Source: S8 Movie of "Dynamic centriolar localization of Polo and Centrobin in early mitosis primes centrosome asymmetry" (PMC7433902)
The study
The authors use fixed super-resolution and live imaging of Drosophila larval neural stem cells (neuroblasts) to study how the two centrosomes of a cell come to differ, and the part played by the mitotic kinase Polo and the centriole protein Centrobin.

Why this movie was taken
It is an optogenetic test. A third-instar neuroblast in an intact brain expresses Polo tagged at its own gene with SspB and EGFP (right panel, green) and the microtubule marker mCherry::Jupiter (left panel, white). It also expresses iLID::PACT::HA (not visible), placed mainly on the mother centriole; under blue light iLID binds SspB, to trap Polo there. Blue light (488 nm), which also excites EGFP, is on for about the first 22 min; afterwards only 561 nm is used, so the right panel is then dark because of the imaging. Spinning disc confocal. Clock h:mm:ss, 0:00:00 to 2:04:30; zero is the start of blue light, shortly before a mitosis. Scale bar 3 µm.

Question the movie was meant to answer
After blue light during mitosis, how do the cell's microtubule-organizing centers behave in the following interphase?

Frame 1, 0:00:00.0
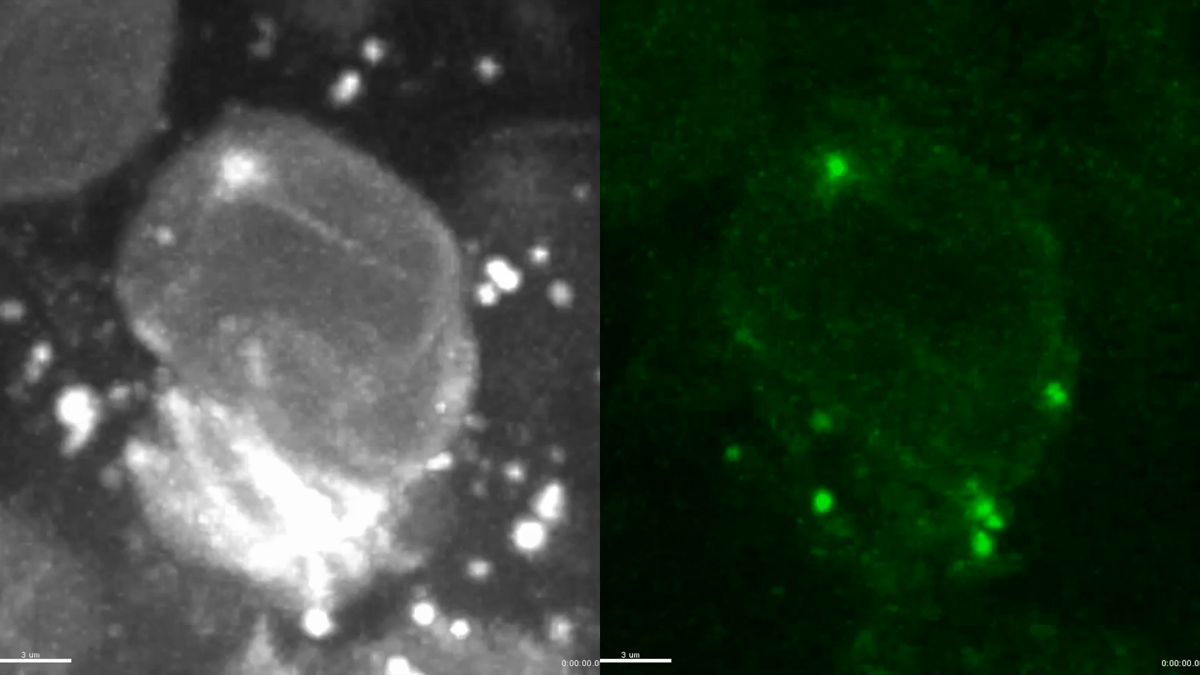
The large cell is a neuroblast, about 14 µm across, which divides asymmetrically to renew itself and bud off small ganglion mother cells. The microtubule-dense cells capping one side are probably earlier progeny, which would make that side basal and the opposite side apical. In wild-type neuroblasts, the centrosomes separate early in interphase. The Centrobin-bearing daughter keeps Polo and pericentriolar material and stays apical as the active microtubule-organizing center (MTOC), while the mother sheds both, falls silent and wanders until it matures again at mitotic entry (PMC10074082). This contrast helps fix the spindle axis. By mitosis each centrosome holds an older and a newer centriole, so the pair within the apical centrosome, which the neuroblast keeps, should supply the next interphase's MTOCs. Light-trapped Polo on the mother centriole tests whether Polo's placement in mitosis decides which of them stays active.

The cell is still before spindle assembly, in late interphase or early prophase: a large nuclear region remains outlined by Jupiter-marked microtubules, and a single apical aster coincides with a sharp Polo focus, as expected of the daughter centrosome. No second aster is evident inside the neuroblast. A small Polo spot at its lateral edge has little Jupiter around it and may belong to a neighbour. Blue light has only just started, so this pattern mostly reflects the cell's prior asymmetry.

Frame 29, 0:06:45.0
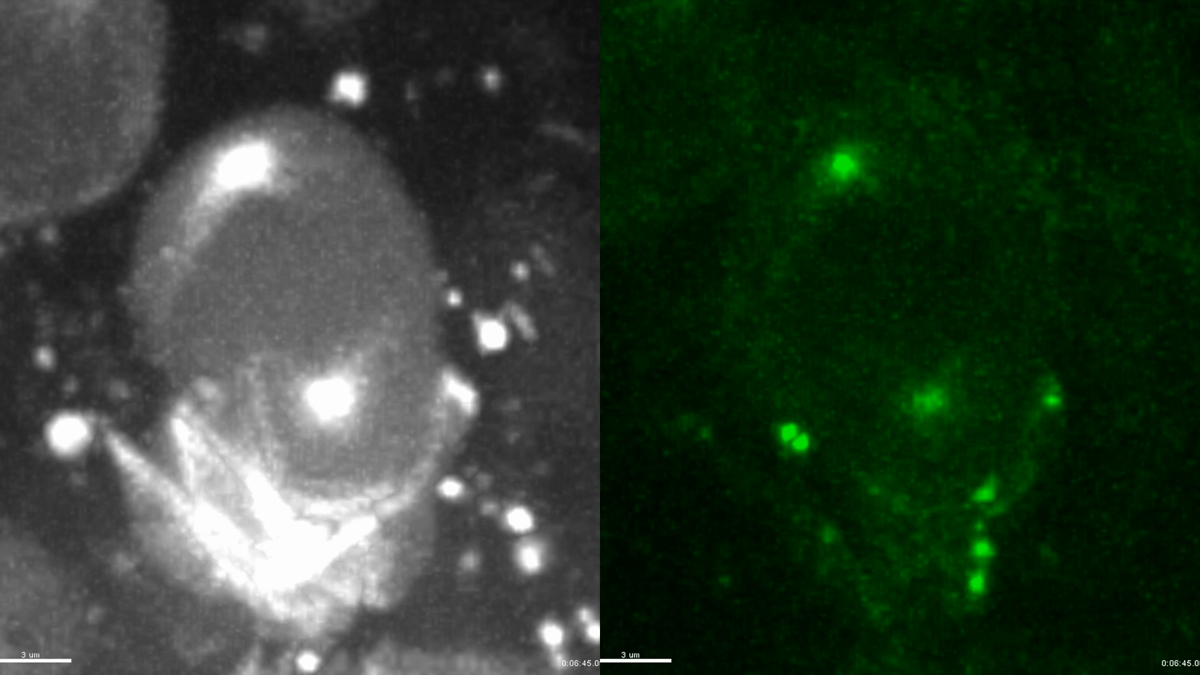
The neuroblast is in prophase, and its quiet second centrosome, presumably the mother, is maturing. In the basal half of the cell, a faint Polo spot and a weak Jupiter haze appear about 3 min in, then grow into a compact aster that nearly rivals the apical one in Jupiter. The apical aster also strengthens, while the fine microtubules around the nuclear region thin out. The cell is probably shifting microtubule growth to two centrosomes, lying roughly along the apical-basal axis for a bipolar spindle, which has not formed yet.

Polo normally drives this maturation by promoting pericentriolar material assembly, so its arrival does not by itself show light trapping; the basal Polo signal is still weaker and more diffuse than the apical one. The new aster appears well away from the apical one, which matches the study's wild-type cells, where the silent centrosome also matures only after it has reached the basal side. This cell's asymmetry before the light therefore looks normal.

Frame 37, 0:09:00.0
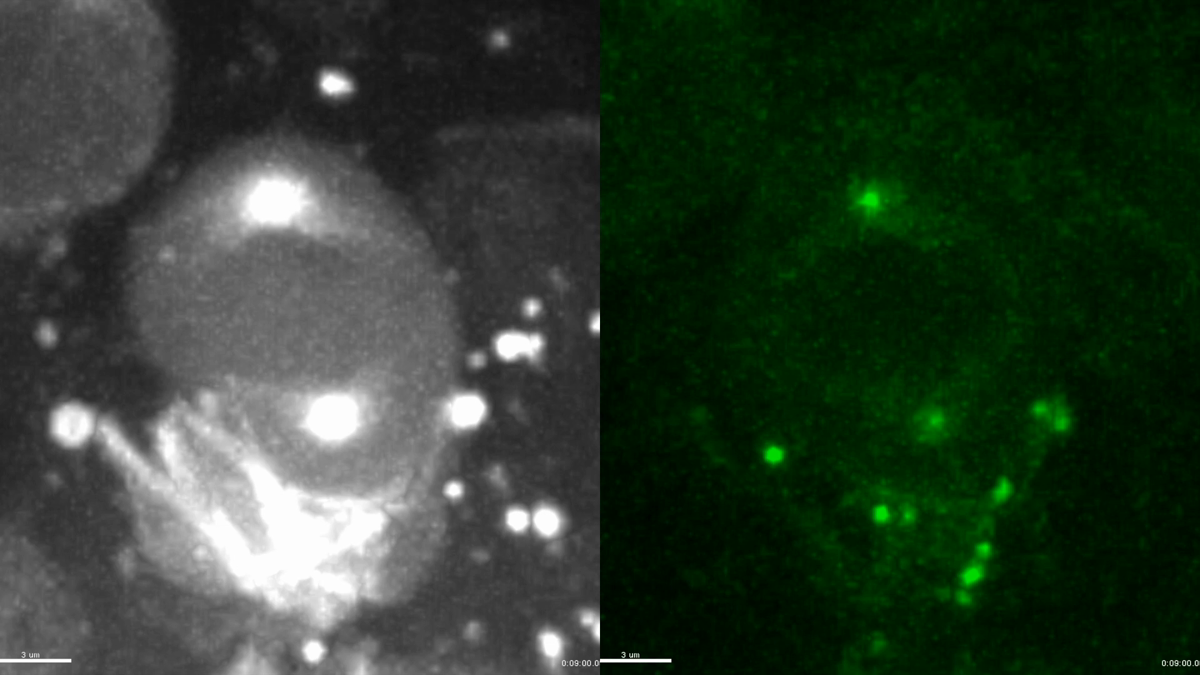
The neuroblast is still in prophase, centring its two asters at opposite poles of the nucleus while it rounds up. The apical aster slides toward the midline of the apical cortex, and its one-sided skirt of microtubules becomes a more even cap over the nucleus. The basal aster strengthens further in Jupiter, so the two are now similar. Dynein and cortical pulling probably position the asters, but neither is visible here. Over the same two minutes the cell grows wider and shorter, bringing the asters about 1.5 µm closer, to about 9 µm; this fits mitotic rounding, usually driven by cortical actomyosin.

No microtubules cross the nuclear region, which still excludes some Jupiter, so there is no sign of spindle assembly or full entry of microtubules through the nuclear envelope. Basal Polo shows no lasting rise and stays weaker than apical Polo despite the similar asters. Nine minutes of blue light have left no visible sign of trapping, but none need be expected at this scale: the trap should favour one of two centrioles inside each focus, which these images cannot separate, and perhaps only a small share of Polo is captured.

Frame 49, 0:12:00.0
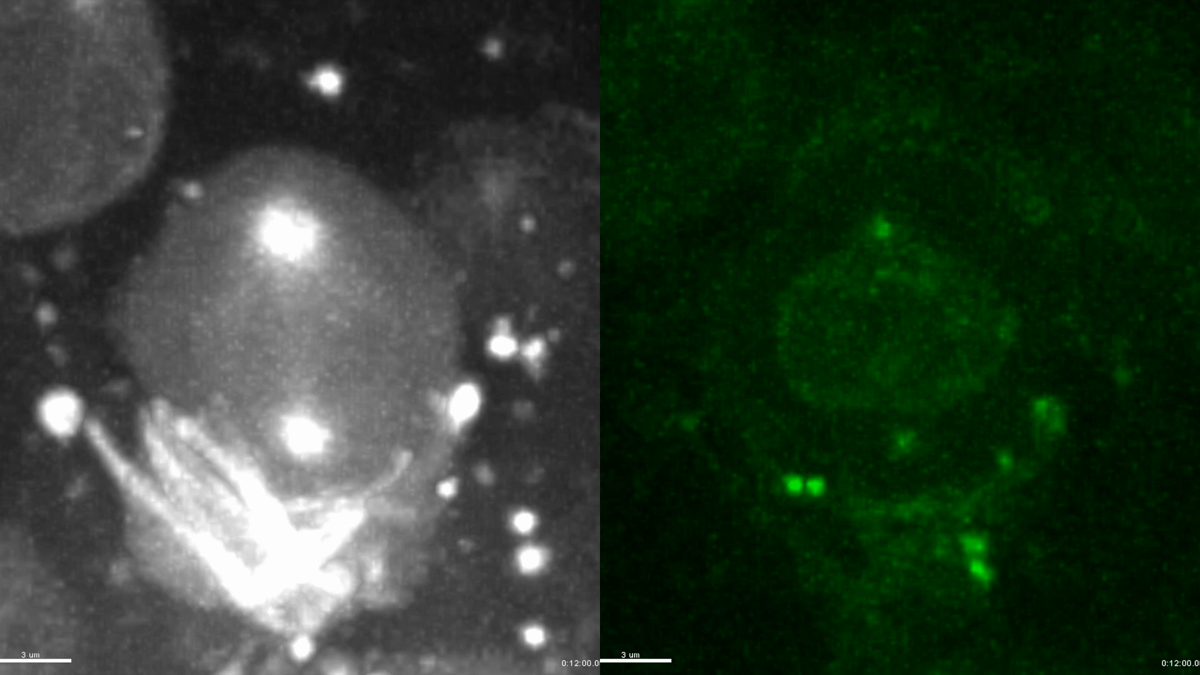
The neuroblast crosses from prophase into prometaphase, as its nucleus opens to the cytoplasm and spindle assembly begins. The nuclear region stops excluding Jupiter between about 10 and 11 min, and by 12 min a faint column of microtubules runs between the asters. Each aster's cap over the nucleus shrinks as microtubules presumably grow inward to search for chromosomes, which are unlabelled. The asters draw about 1 µm closer, and the basal one slides beneath the apical one, setting the spindle axis more squarely along the presumed apical-basal axis.

Polo redistributes too: a faint rim around the nucleus appears first, then signal fills the interior above cytoplasmic level. In other fly cells Polo is found at the nuclear envelope in prophase and on centromeres (PMC3265468), while membranes persist around the spindle; the rim may be such an envelope remnant. Both centrosomal Polo spots dim, by roughly a quarter to a half. Bleaching or focus may contribute, but the nuclear rise argues for real redistribution. Neither centrosome gains Polo, and the centrioles within each focus are not resolved, so trapping cannot be judged.

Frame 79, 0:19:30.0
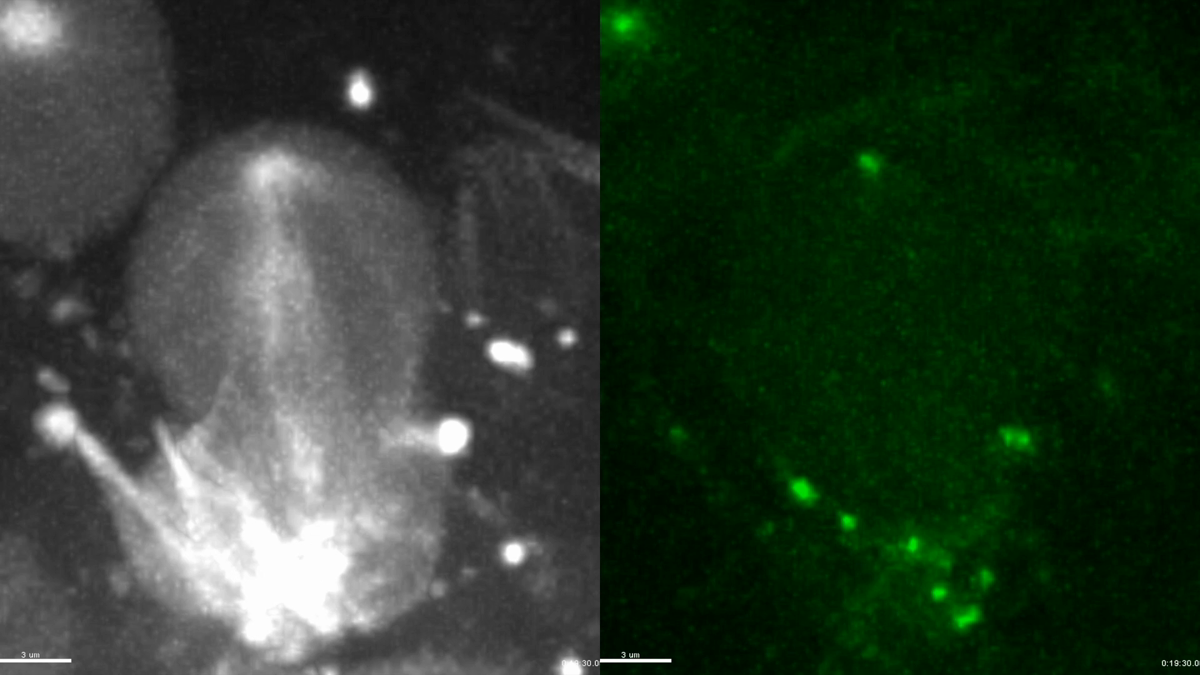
The neuroblast builds its spindle, then passes through metaphase into anaphase and probably begins an asymmetric cleavage. Over the first 2-3 min the compact asters give way to a bipolar, initially hollow-looking spindle as their poles separate from about 8.5 to 12.5 µm. Polo puncta appear within the spindle from about 12:45, gather into a short row across its equator at 15:00 and are gone by 16:30. They are probably kinetochores, where Polo sits in other fly cells (PMC3265468), so the row suggests chromosomes aligning and the loss suggests stable attachment. By about 18 min Jupiter concentrates in the two half-spindles, probably as kinetochore microtubules shorten. By 19:30 they have faded to a thin central bundle, the cell is longer, and its sides draw inward toward the basal end, as expected before a small daughter forms.

The apical Polo focus, dimmest at about 12:45, recovers about 1.7-fold by 18:45, as its aster spreads beneath the cortex. That may be normal or aided by the trap; its centrioles are not resolved. The basal pole merges with the Jupiter- and Polo-rich progeny. A neighbouring neuroblast gains a Polo-rich aster, probably entering mitosis.

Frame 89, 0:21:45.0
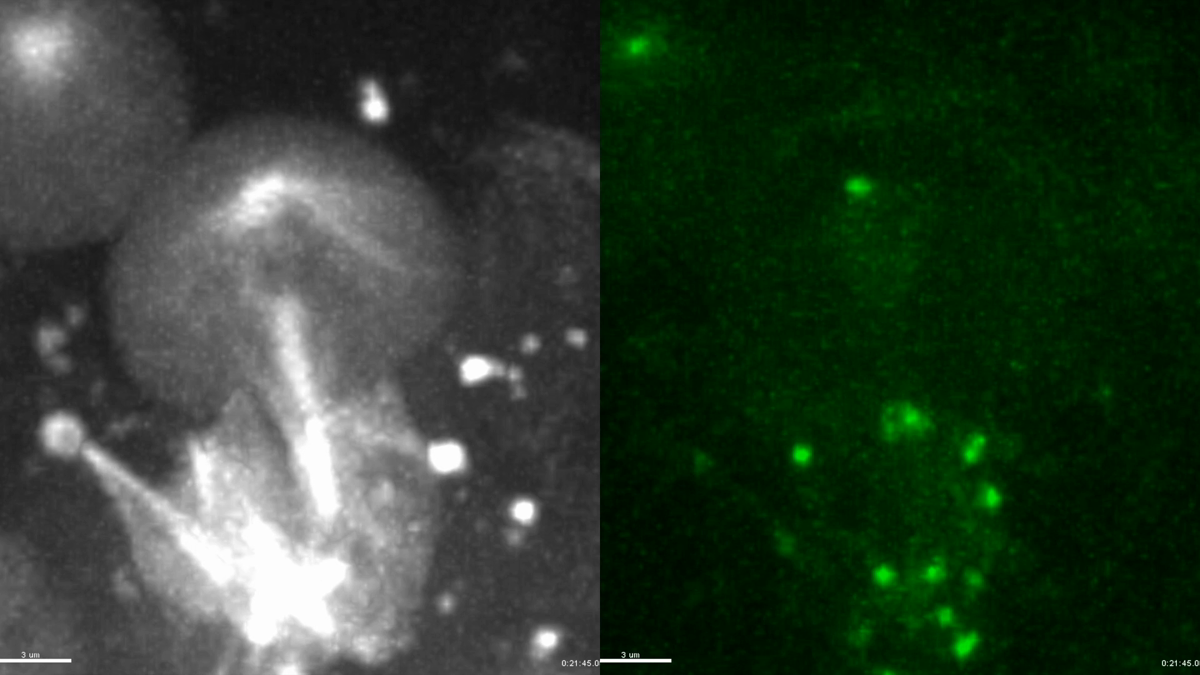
The neuroblast is in telophase and cutting off a small basal daughter. Its central spindle detaches from the apical aster at about 20 min, then compacts within a minute into a tight Jupiter bundle about 9 µm long that runs through the narrowing neck. The apical side swells and rounds as the neck forms, presumably through contractile-ring squeezing and relaxing apical cortex. By 21:45 Polo clusters midway along the bundle, at the neck; in other fly cells the midzone protein Feo brings it there, and it marks the future midbody (PMC11682627).

The apical aster keeps its Polo focus and spreads into arms over a Jupiter-poor, faintly Polo-containing region, probably the reforming nucleus.

The basal centrosome goes to the daughter, so the next interphase's MTOCs should come from the mother and daughter centrioles within the apical centrosome. This is still a single Polo focus, undimmed since anaphase, so Polo is present there at mitotic exit, but its share on the mother centriole cannot be told.

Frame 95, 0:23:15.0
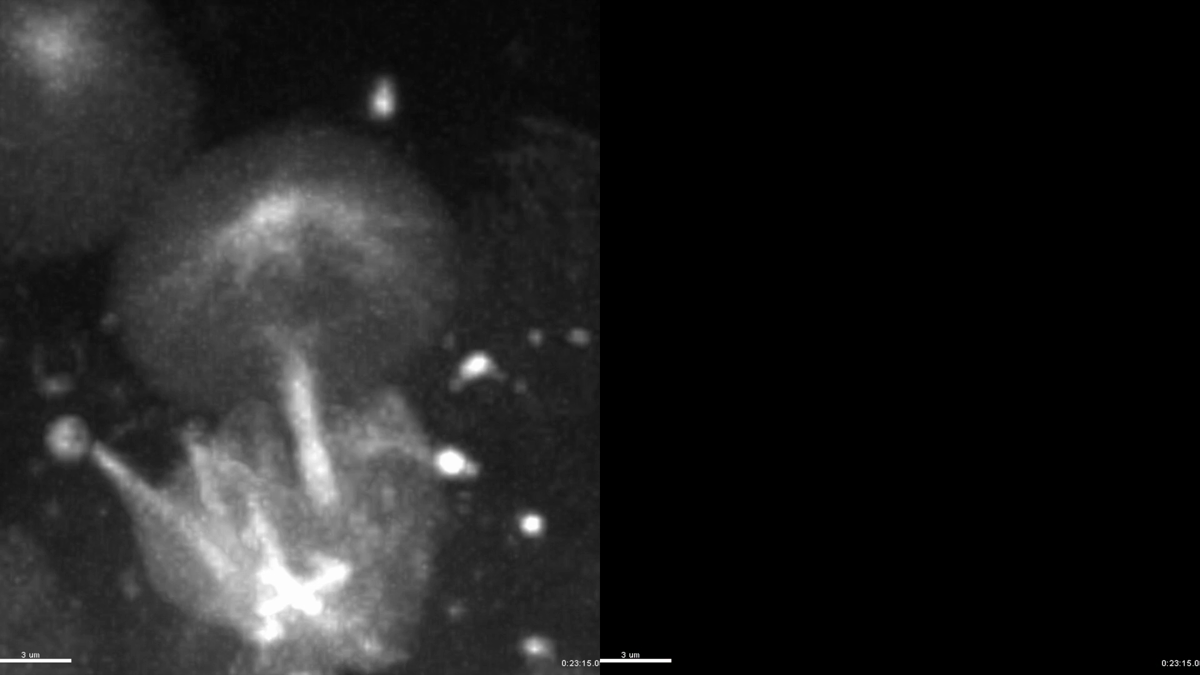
The neuroblast is finishing telophase and starting to rebuild its interphase microtubule array. The central spindle shortens from about 9 to 7 µm, mostly at its apical end, and now sits largely in the neck and daughter, probably as the midzone compacts toward a midbody; final membrane separation cannot be judged. The apical aster changes from a compact focus with a few arms into a broader arch draped over a widening Jupiter-poor region, which supports the reading of a reforming, expanding nucleus. Jupiter looks dimmer in neighbouring cells too, so the aster's fading is not good evidence that it is losing activity.

Blue light has ended, so Polo can no longer be followed. In other work, iLID releases SspB within about a minute or so in the dark, so the trap should already be loosening; any lasting effect would probably reflect what Polo did during mitosis. The apical centrosome still gives one MTOC, with no visible separation of its two centrioles.

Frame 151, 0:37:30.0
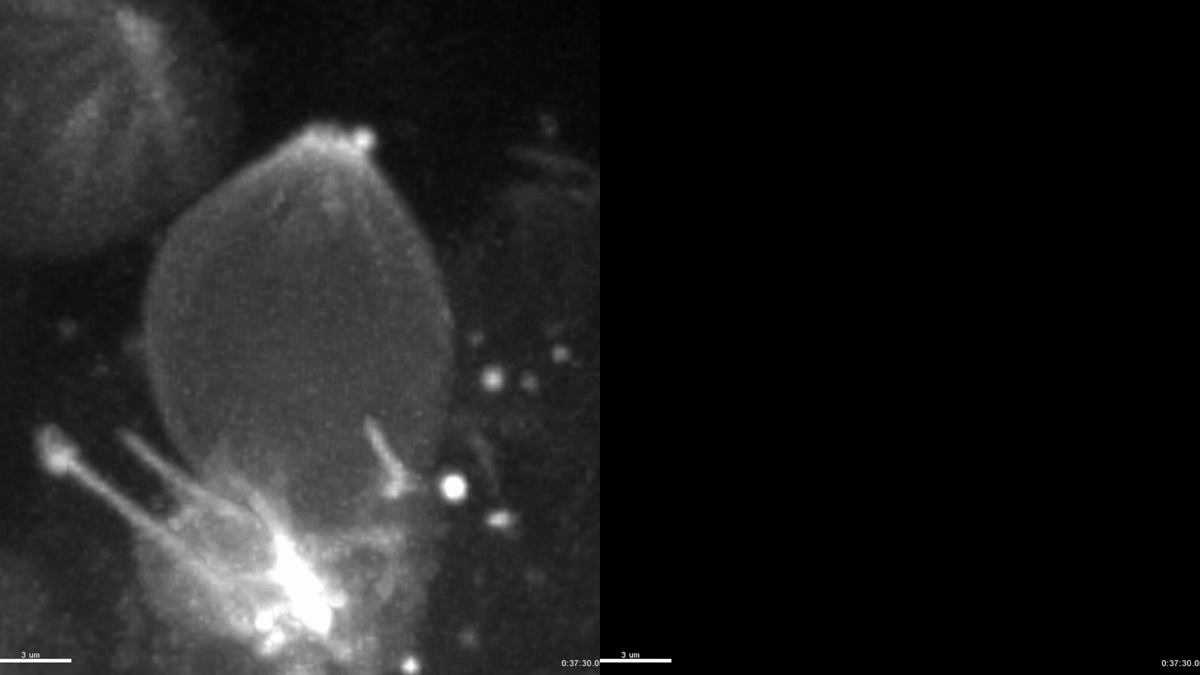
The neuroblast completes its mitotic exit and settles into early interphase with one MTOC region at the apical cortex. The central spindle shrinks to a short remnant at about 26 min, when a thin Jupiter-lined arc crosses the neck, and the remnant is lost by about 30 min. This fits midzone disassembly and a new cell boundary, though abscission itself cannot be judged.

Meanwhile the apical aster climbs to the cortex by about 30 min, probably drawn by dynein, and sends long microtubules down both sides of the nuclear region. The cell lengthens from about 12 to 16 µm and its apical end tapers, probably as mitotic rounding relaxes. The aster then flattens into a cap 2-3 µm wide, while its long fibres fade and Jupiter sharpens along the cortex.

The cap could hold two active centrosomes side by side, or one, and the frames cannot resolve which. The bright knob beside it is not evidence of a second, because it came from outside the cell. No separate MTOC has appeared elsewhere.

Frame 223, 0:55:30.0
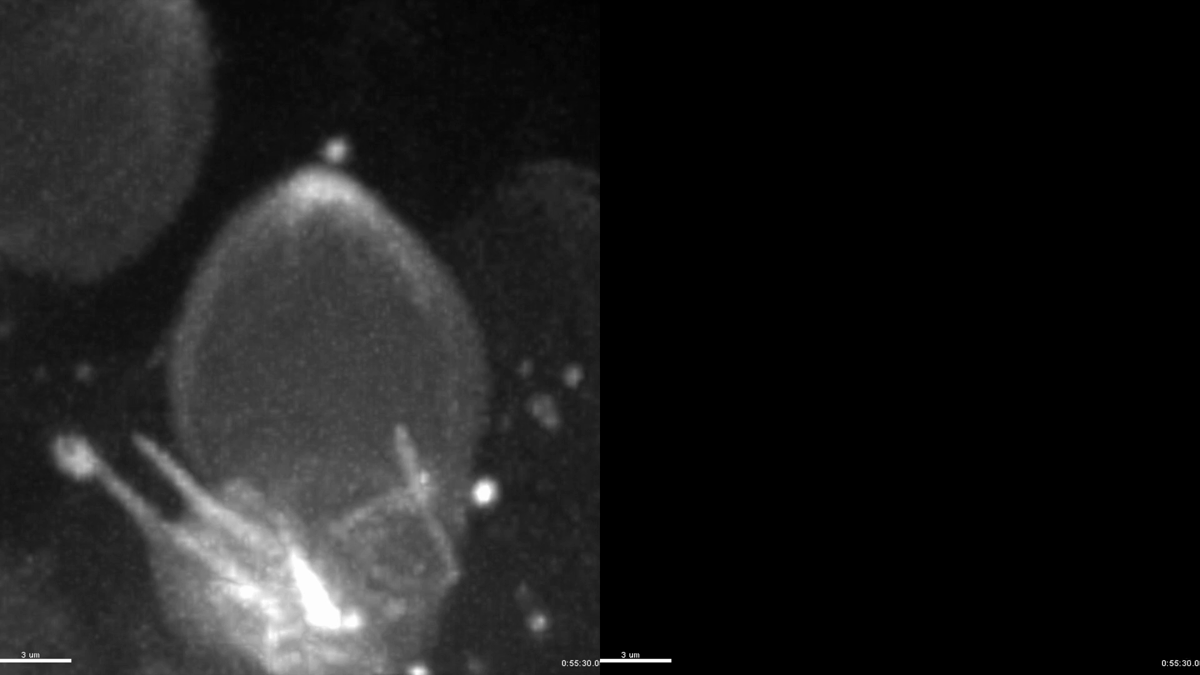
The neuroblast stays in interphase with one resolvable apical MTOC region and reorganises its microtubules around the nucleus. The thin cortical Jupiter line of 37 min thickens into a band about 1-2 µm deep, clearest from about 46 min. It descends from the cap along both flanks and leaves a Jupiter-poor interior that is probably the large nucleus. The cap persists, so the MTOC is probably still nucleating or anchoring microtubules.

The pointed apex holds until about 46 min, then retracts 1.5-2 µm, mostly in the last few minutes, and becomes a dome. Cortical relaxation or lost contact with a neighbour could explain this; it is not evidence of mitotic entry. The outside knob is now detached, confirming that it was not a second MTOC.

No second aster leaves the cap. Two active centrosomes could still be clustered there, while a silent mother centriole would be invisible to Jupiter. Basally, a small Jupiter-outlined cell grows clearer, perhaps the new ganglion mother cell.

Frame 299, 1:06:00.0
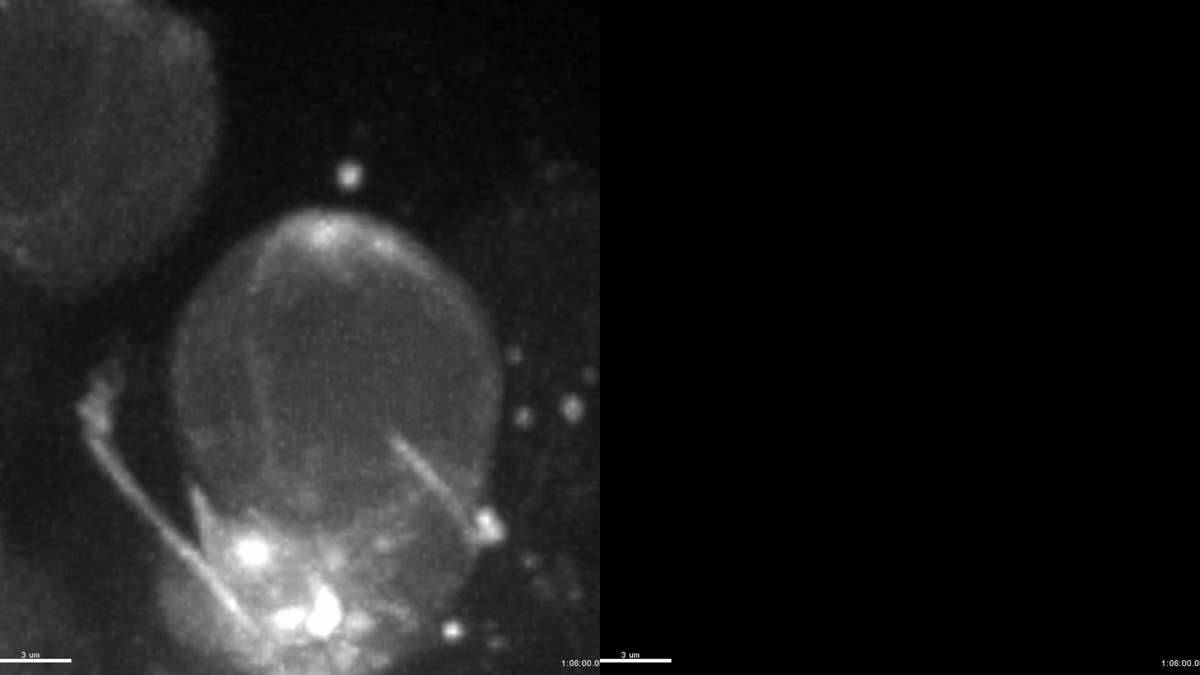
The neuroblast's apical cap now resolves into two neighbouring MTOCs, the first sign that both centrosomes may be active in this interphase. Jupiter is still one broad patch at about 1:01:30, then splits into two lobes at 1:02:15. At 1:03 they are almost equally bright and about 2 µm apart. The lobe at the apex stays strong, while its partner drifts along the cortex and weakens, so that by 1:06 it is the dimmer one, about 2.5-3 µm away. In the study's wild-type cells only one apical MTOC is seen at this stage, and the second first appears in the basal half shortly before mitosis, as it did in this cell before the light. Two similar foci emerging from one apical cap therefore fit a mother centrosome that never fell silent, perhaps because Polo trapped during mitosis preserved its pericentriolar material. Without a centriole marker, neither focus can be assigned to mother or daughter, and early rematuration of the mother remains possible.

A thin microtubule bundle now runs basally from beside the stronger focus, probably along the nuclear surface. The apex retracts about 2 µm and the cell widens slightly, losing its taper; no spindle suggests mitosis yet.

